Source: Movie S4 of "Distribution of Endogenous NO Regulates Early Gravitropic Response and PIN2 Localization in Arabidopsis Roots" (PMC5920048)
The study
The authors change nitric oxide (NO) levels in Arabidopsis thaliana seedling roots with drugs, rotate the roots by 90°, and measure tip angle and growth by automated image analysis.

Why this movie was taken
It shows roots in the NO-scavenger condition; the label reads "1.0 mM cPTIO treatment". cPTIO removes NO. Seedlings (Col-0 background; probably wild type, not stated for this movie) were grown vertically for 3 days, treated for 60 min, then rotated by 90°. Four separate roots are stacked in one field, running horizontally with tips to the right. Gravity is presumably toward the bottom of the frame, but this is not marked. Images are greyscale from infrared-sensitive CCD cameras, with no fluorescent marker. In the assay, images were taken every 2 min for 8 h at 100 px/mm; the movie has 25 frames, and its frame interval, time span and final scale are not stated. No clock or scale bar is visible.

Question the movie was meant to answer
How does each root's growth and tip direction change over time after rotation under this treatment, and do the roots behave alike?

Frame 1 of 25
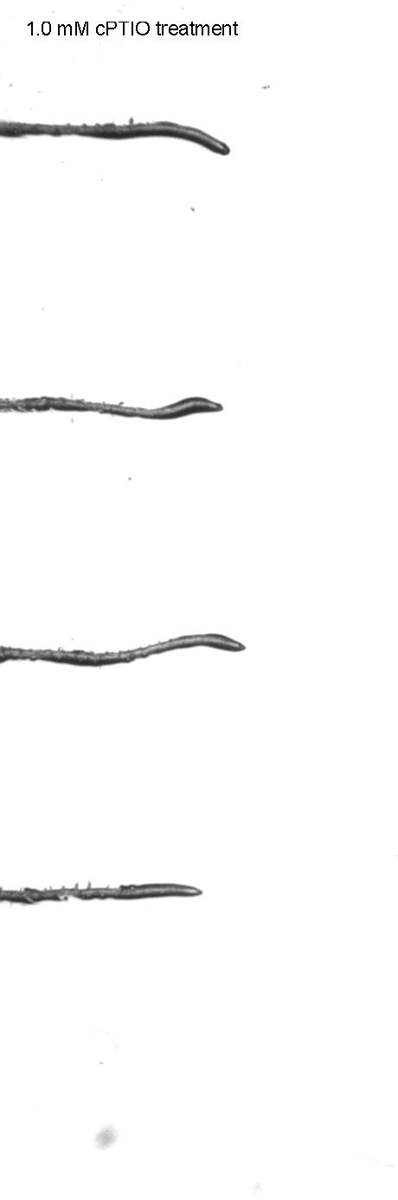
Each of these four Arabidopsis primary roots senses gravity at its tip and bends a short distance behind it. From other work, starch-filled statoliths in the columella cells of the root cap settle onto the new lower side after rotation. PIN carriers then send more auxin along that flank, where it slows cell elongation; the upper flank outgrows it and the tip turns down. NO has been implicated in this auxin-dependent response, so scavenging it with cPTIO tests whether sensing, bending or elongation itself depends on it. Tip advance and tip angle can be read separately here, but statoliths, auxin and NO cannot be seen.

The roots begin from different postures. The uppermost root already points about 30° below horizontal, curved through its smooth distal region. The second carries an S-shaped bend with its tip nearly level, the third arches and then dips slightly at the tip, and the lowest is almost straight and horizontal. Short root hairs mark older, differentiated tissue behind the smooth growing ends. The existing curves may be waviness from before rotation or, especially in the uppermost root, an early gravity response; one frame cannot separate these. Each root must therefore be judged against its own starting angle.

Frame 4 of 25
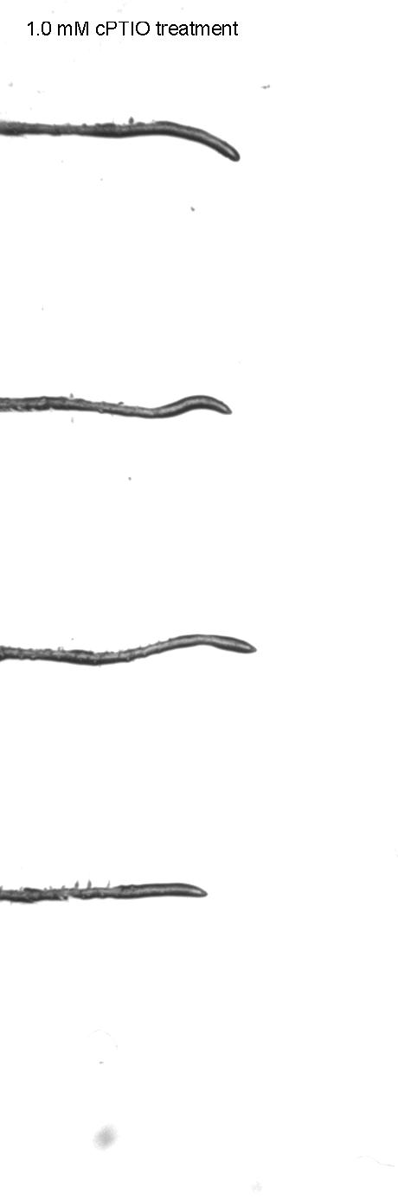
All four roots are still elongating under cPTIO, but their bending has already diverged. The second root responds most clearly: its nearly level tip turns progressively to roughly 25° below horizontal, and the bend lies just behind the tip, where the upper flank must be elongating faster than the lower. The uppermost root turns too, by about half as much, steepening from just under 30° to about 35°.

The third root advances about as far as these two, yet its tip holds its shallow dip. Growth alone therefore does not guarantee a turn; its auxin asymmetry may be weak or delayed, or an ongoing wave may be offsetting it. The lowest root advances only about half as far and stays almost level, with at most a slight droop at its end, so slow elongation may be limiting its curvature.

The older, hair-bearing regions keep their shape, as expected of cells that have finished elongating. Without untreated roots here, this spread cannot be assigned to cPTIO.

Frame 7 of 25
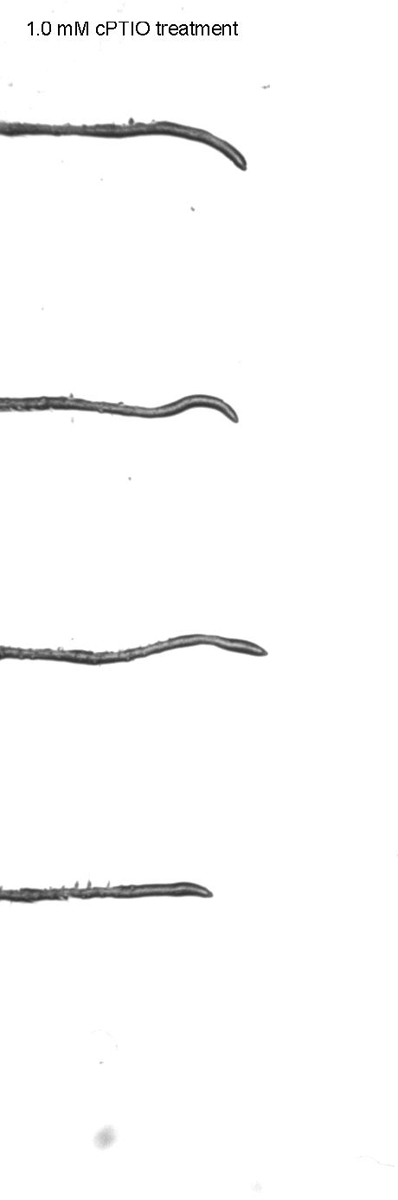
Gravity-directed bending is now under way in three of the four roots, so the cPTIO treatment has not abolished it; how far NO has actually fallen cannot be seen, and cPTIO can break down within minutes in Arabidopsis seedlings (PMC3756283). The uppermost and second roots steepen to about 40–50° below horizontal. Their new curvature lies close behind the tip, probably in the distal elongation zone, where cells on the upper flank must be lengthening faster than those below. The uppermost root keeps turning at about the pace of its first interval, so it is adding a response to its starting curve.

The lowest root has only just begun to hook down at its end, although it still advances no more than half as far as the others. The third root advances about as far as the two strongest benders but keeps its shallow dip. This weakens my earlier suggestion that slow elongation limits bending: the roots seem to differ in how unevenly their flanks grow. The third root's auxin asymmetry may be weak or late, or an opposing wave may be masking it; neither can be seen here.

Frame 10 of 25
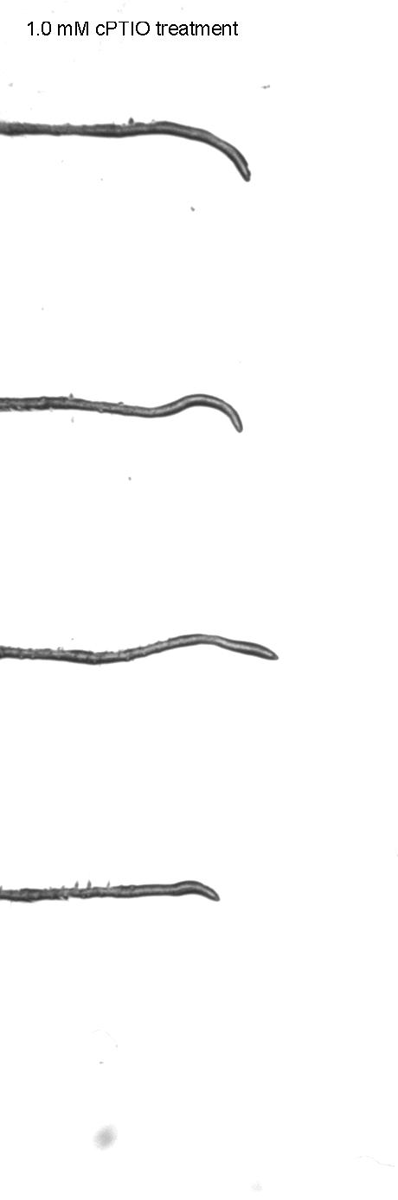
The two strongest benders keep turning toward the presumed gravity vector, so under cPTIO they can sustain unequal flank growth. The uppermost and second tips steepen from about 40–50° to roughly 60–65° below horizontal. Their older bends stay in place, so the turn comes from cells still elongating behind the tip. In other work, auxin asymmetry fades once the tip passes about 40° below horizontal; if so here, later turning may be carry-over from earlier signalling.

The lowest root strengthens its hook to about 25–30°, a delayed but definite response, and its elongation picks up sharply at the same time, to roughly three-quarters of the others' pace or more. The third root advances about as far as the leaders yet steepens only a few degrees, to about 20°. Growth and turning remain uncoupled in that root, pointing to weak flank asymmetry or an opposing wave.

A small notch develops on the uppermost root's upper flank near its tip, probably root cap cells peeling away.

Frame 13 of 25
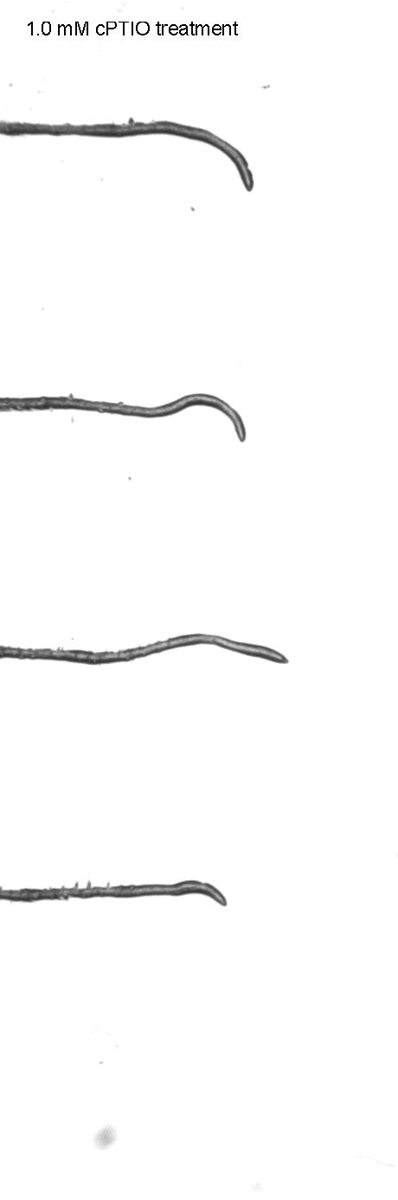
The two strongest benders are approaching vertical while their growth continues. The uppermost and second tips now point about 70–75° below horizontal, so their advance is almost entirely downward. They gain only about 10° here, against almost 20° over the previous interval, while elongating nearly as fast. Slower turning at similar growth fits flank growth becoming more even as the tips near the gravity vector.

The lowest root deepens its hook to about 40° and now advances more than four-fifths as far as the others, so its elongation has nearly caught up. The third root still advances as far as the leaders yet holds at about 20°. Its persistent shallow angle makes a passing opposing wave less likely and favours weak flank asymmetry, though a long-lived opposing bias remains possible.

The uppermost root's notch stays nearly in place as the tip grows past it, and a smaller notch on the lowest root's upper flank does the same. That fits shed cap cells stuck to the surface rather than living tip tissue, which would be carried forward.

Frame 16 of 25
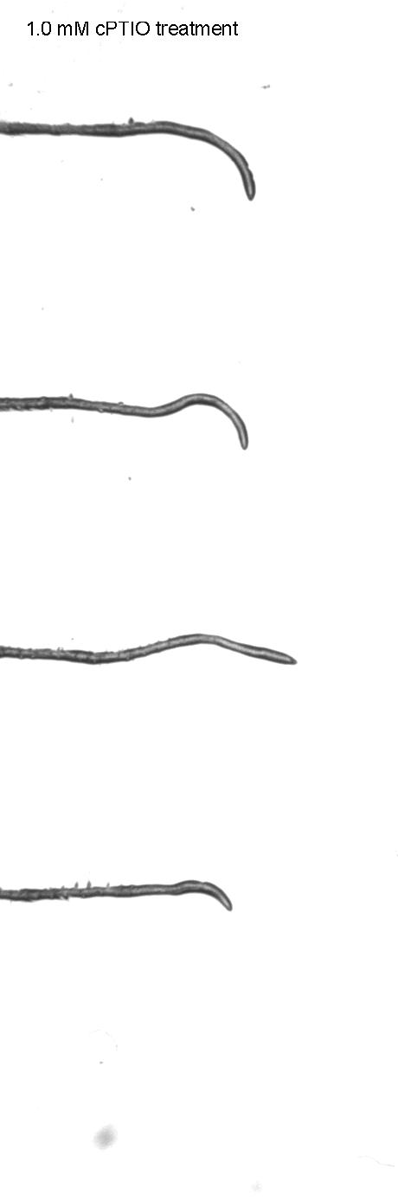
The third root starts to bend back, away from the presumed gravity vector: its tip eases from about 20° to about 15° below horizontal while it still grows about as far as the leaders. Its lower flank must now be outgrowing its upper one slightly. I leaned earlier toward weak flank asymmetry alone; weak asymmetry would leave the angle steady, so a turn in the opposite direction favours an opposing bias. Slow growth does not explain its failure to turn down.

The uppermost and second roots have almost realigned with that vector. Their tips move from about 70–75° to roughly 80° below horizontal, and the uppermost now advances almost straight down. This smaller gain strengthens the idea that growth of the two flanks is evening out, probably as the gravity stimulus weakens near vertical. Under cPTIO, these two roots can still nearly complete the reorientation. They and the third root all advance a little less than before.

The lowest root is still mid-response: its tip steepens to about 45–50° and it advances roughly four-fifths as far as the others. Its older base stays level, so the turn comes from newly elongated cells.

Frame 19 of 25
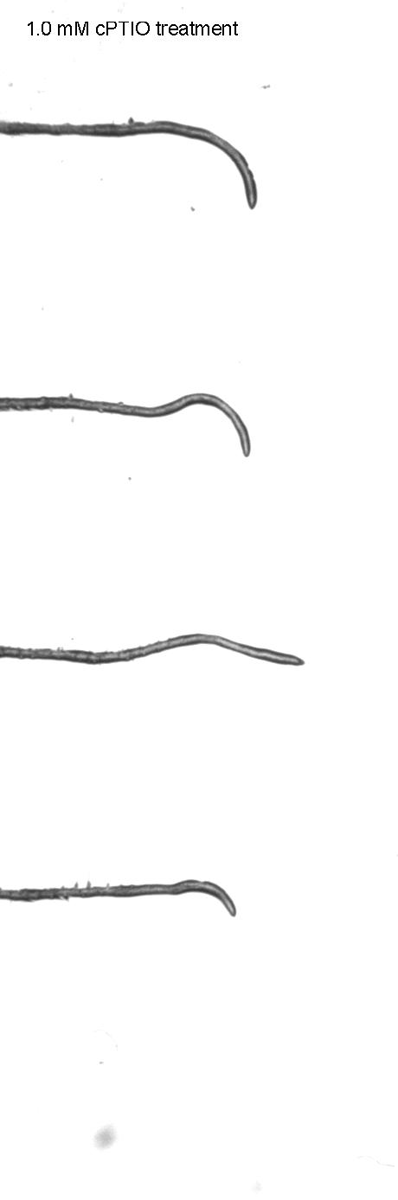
The third root continues to bend slightly away from the gravity vector: its tip advances almost level and its dip eases from about 15° to roughly 10–13°. Its lower flank must still be elongating a little faster than its upper one. The change per interval is small but in the same direction as before. It favours an opposing bias, such as a growth wave or reversed auxin asymmetry, over weak gravity asymmetry alone, although the cause cannot be seen. It elongates about as fast as the leaders, but all three now advance roughly a third less than at their fastest.

The lowest root keeps responding, its tip steepening to about 50–55° while it advances about as far as the others. The uppermost and second roots grow almost straight down at roughly 80–85°, with little further turning, as expected when flank growth evens out near vertical. Under cPTIO, the four roots thus share similar growth but not a common direction; without controls, cPTIO's part in that spread is unresolved.

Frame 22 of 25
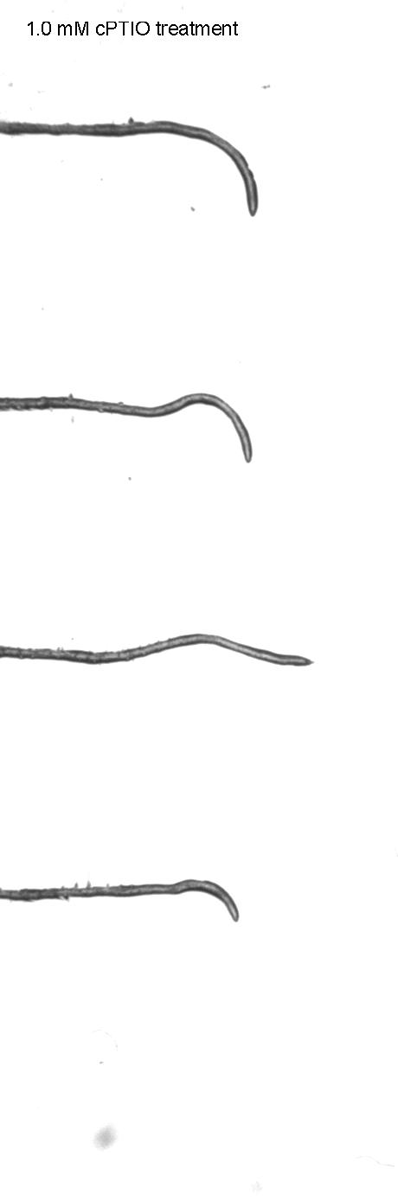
The third root keeps bending away from the presumed gravity vector. Its end flattens from about 10–13° to roughly 5° below horizontal, and its tip advances with no measurable descent. The new upward curve lies just behind the tip, so cells on the lower flank must still be elongating slightly faster than those above. Continuing in the same direction, this strengthens the case for an opposing bias, whether a growth wave or reversed auxin asymmetry; touch or slippage on the medium could also contribute. A fine point now projects from this tip, probably a cap cell or mucilage, and exaggerates its latest advance.

The lowest root still responds to gravity, steepening by almost another 10° to just over 60°, as large a step as in the previous interval, while advancing somewhat less than the uppermost and second roots. Those two grow almost straight down with little further turning, so their flanks are now nearly balanced. Under cPTIO, elongation persists in all four roots while their directions remain split.

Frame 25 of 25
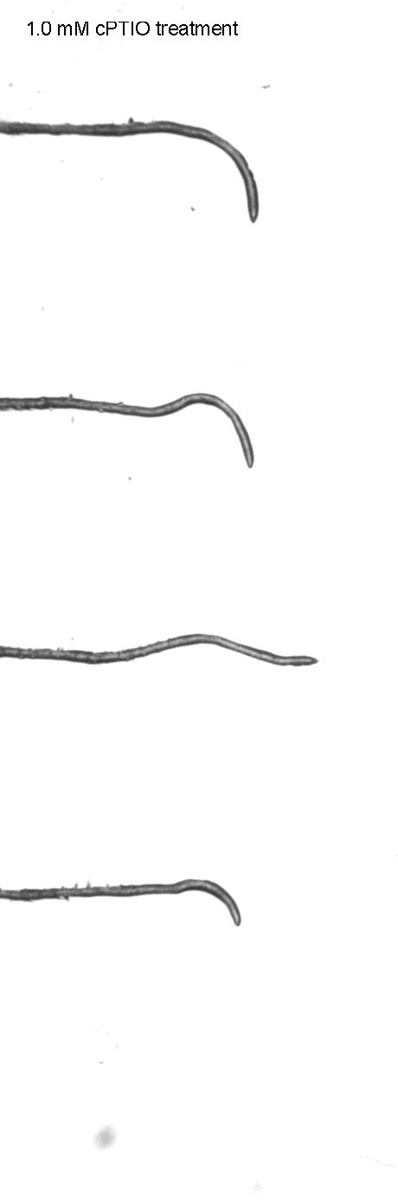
The third root finishes level rather than pointing down. Its end flattens from about 5° below horizontal to roughly 0°, and the tip rises very slightly as it advances. Its lower flank has probably kept a small growth advantage, so an opposing bias still fits better than weak gravity asymmetry alone, though its source cannot be seen. The fine point on this tip has blunted, consistent with mucilage or a cap cell rather than growth; allowing for it, elongation roughly matches the uppermost root's.

The lowest root turns slightly further, to about 65–70°, still short of vertical. The uppermost root extends straight down with nearly balanced flanks. The second stops turning and eases back by a couple of degrees to just under 80°, its newest growth running straight. The uppermost, second and third roots now advance only about half as far per interval as at first.

Under cPTIO, all four roots thus keep elongating, but two reorient nearly fully, one late and incompletely, and one not at all. In the paper's control movie all four roots slope steeply down by the last frame, so a root ending level is not matched there; with four roots in each, that links the spread to treatment only tentatively.

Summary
Arabidopsis roots probably detect rotation through statoliths settling in the root cap, then use asymmetric auxin to make upper-flank cells elongate faster than lower-flank cells. NO also gathers on the lower side of gravistimulated roots and modulates auxin transport and signalling (PMC7601833). Only growth and curvature are visible here. No clock is shown, so times are frame numbers.

Under cPTIO, the second root's nearly level tip turns down by frame 4, reaching 40–45° below horizontal by frame 7 and about 80° by frame 19, then holds. The uppermost starts near 26°, passes 70° by frame 13 and finishes almost vertical. Both slow their turning as they near the presumed gravity vector. The lowest root hooks only from about frame 7 and ends at 65–70°. The third dips to about 20° by frames 10–13, then bends back to level by frame 25.

All four keep elongating, but advance slows in the later frames. Older tissue keeps its bends, so reorientation comes from newly elongating cells.

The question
The movie answers clearly that these four roots do not behave alike. Frames 1, 7, 13, 19 and 25 show two nearly complete reorientations, one late and incomplete response and one root ending level. Growth differs less: the third root advances about as far as the two strongest benders without turning down, so elongation and bending are separable.

The time course is answered only partly. The order of events is clear, but rates per hour are not, because frame interval and scale are unstated and starting angles differ.

The companion movies help with cPTIO's part. All four control roots turn down, ending about 70–90° below horizontal, even one that started tilted up. In the 0.2 mM movie and the other 1.0 mM movie, five of eight roots bend clearly upward, two turn down and one hardly grows. cPTIO therefore probably scatters direction rather than abolishing bending; the two fast responders here turn at least as readily as the controls. This fits a report that 1 mM cPTIO reduces wild-type root bending (PMC8197844). The samples are four roots per movie, and cPTIO can break down within minutes in seedlings (PMC3756283), so the NO level reached is unknown.

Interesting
1. The third root reverses its slight downturn while still growing (frames 13–25). An opposing growth wave, reversed auxin asymmetry or contact with the medium could explain this. I am confident of the reversal, not its cause; upward bends in the other cPTIO movies but in no control root make a treatment effect more likely than chance waviness. Imaging DII-VENUS or DR5 reporters and statoliths, with and without cPTIO, could separate a failed gravity signal from an overridden one.

2. Elongation falls by roughly 40–50% in the uppermost, second and third roots between frames 1–7 and 19–25, assuming even frame spacing. Control roots, also rotated, hold their rate or speed up by as much as half, and slowing in the non-bending root also argues against bending as the cause. Prolonged cPTIO is the likeliest explanation, though plate differences such as drying remain possible. I am sure of the slowing. Washout and unrotated cPTIO roots would test this.

3. The lowest root's advance rises by two-thirds or more from frames 1–7 to 7–13 as its hook strengthens, then declines. Recovery from handling or treatment might permit both growth and bending. This is tentative, from one root. Tracking growth before rotation in many roots would show whether early rate predicts bending delay.

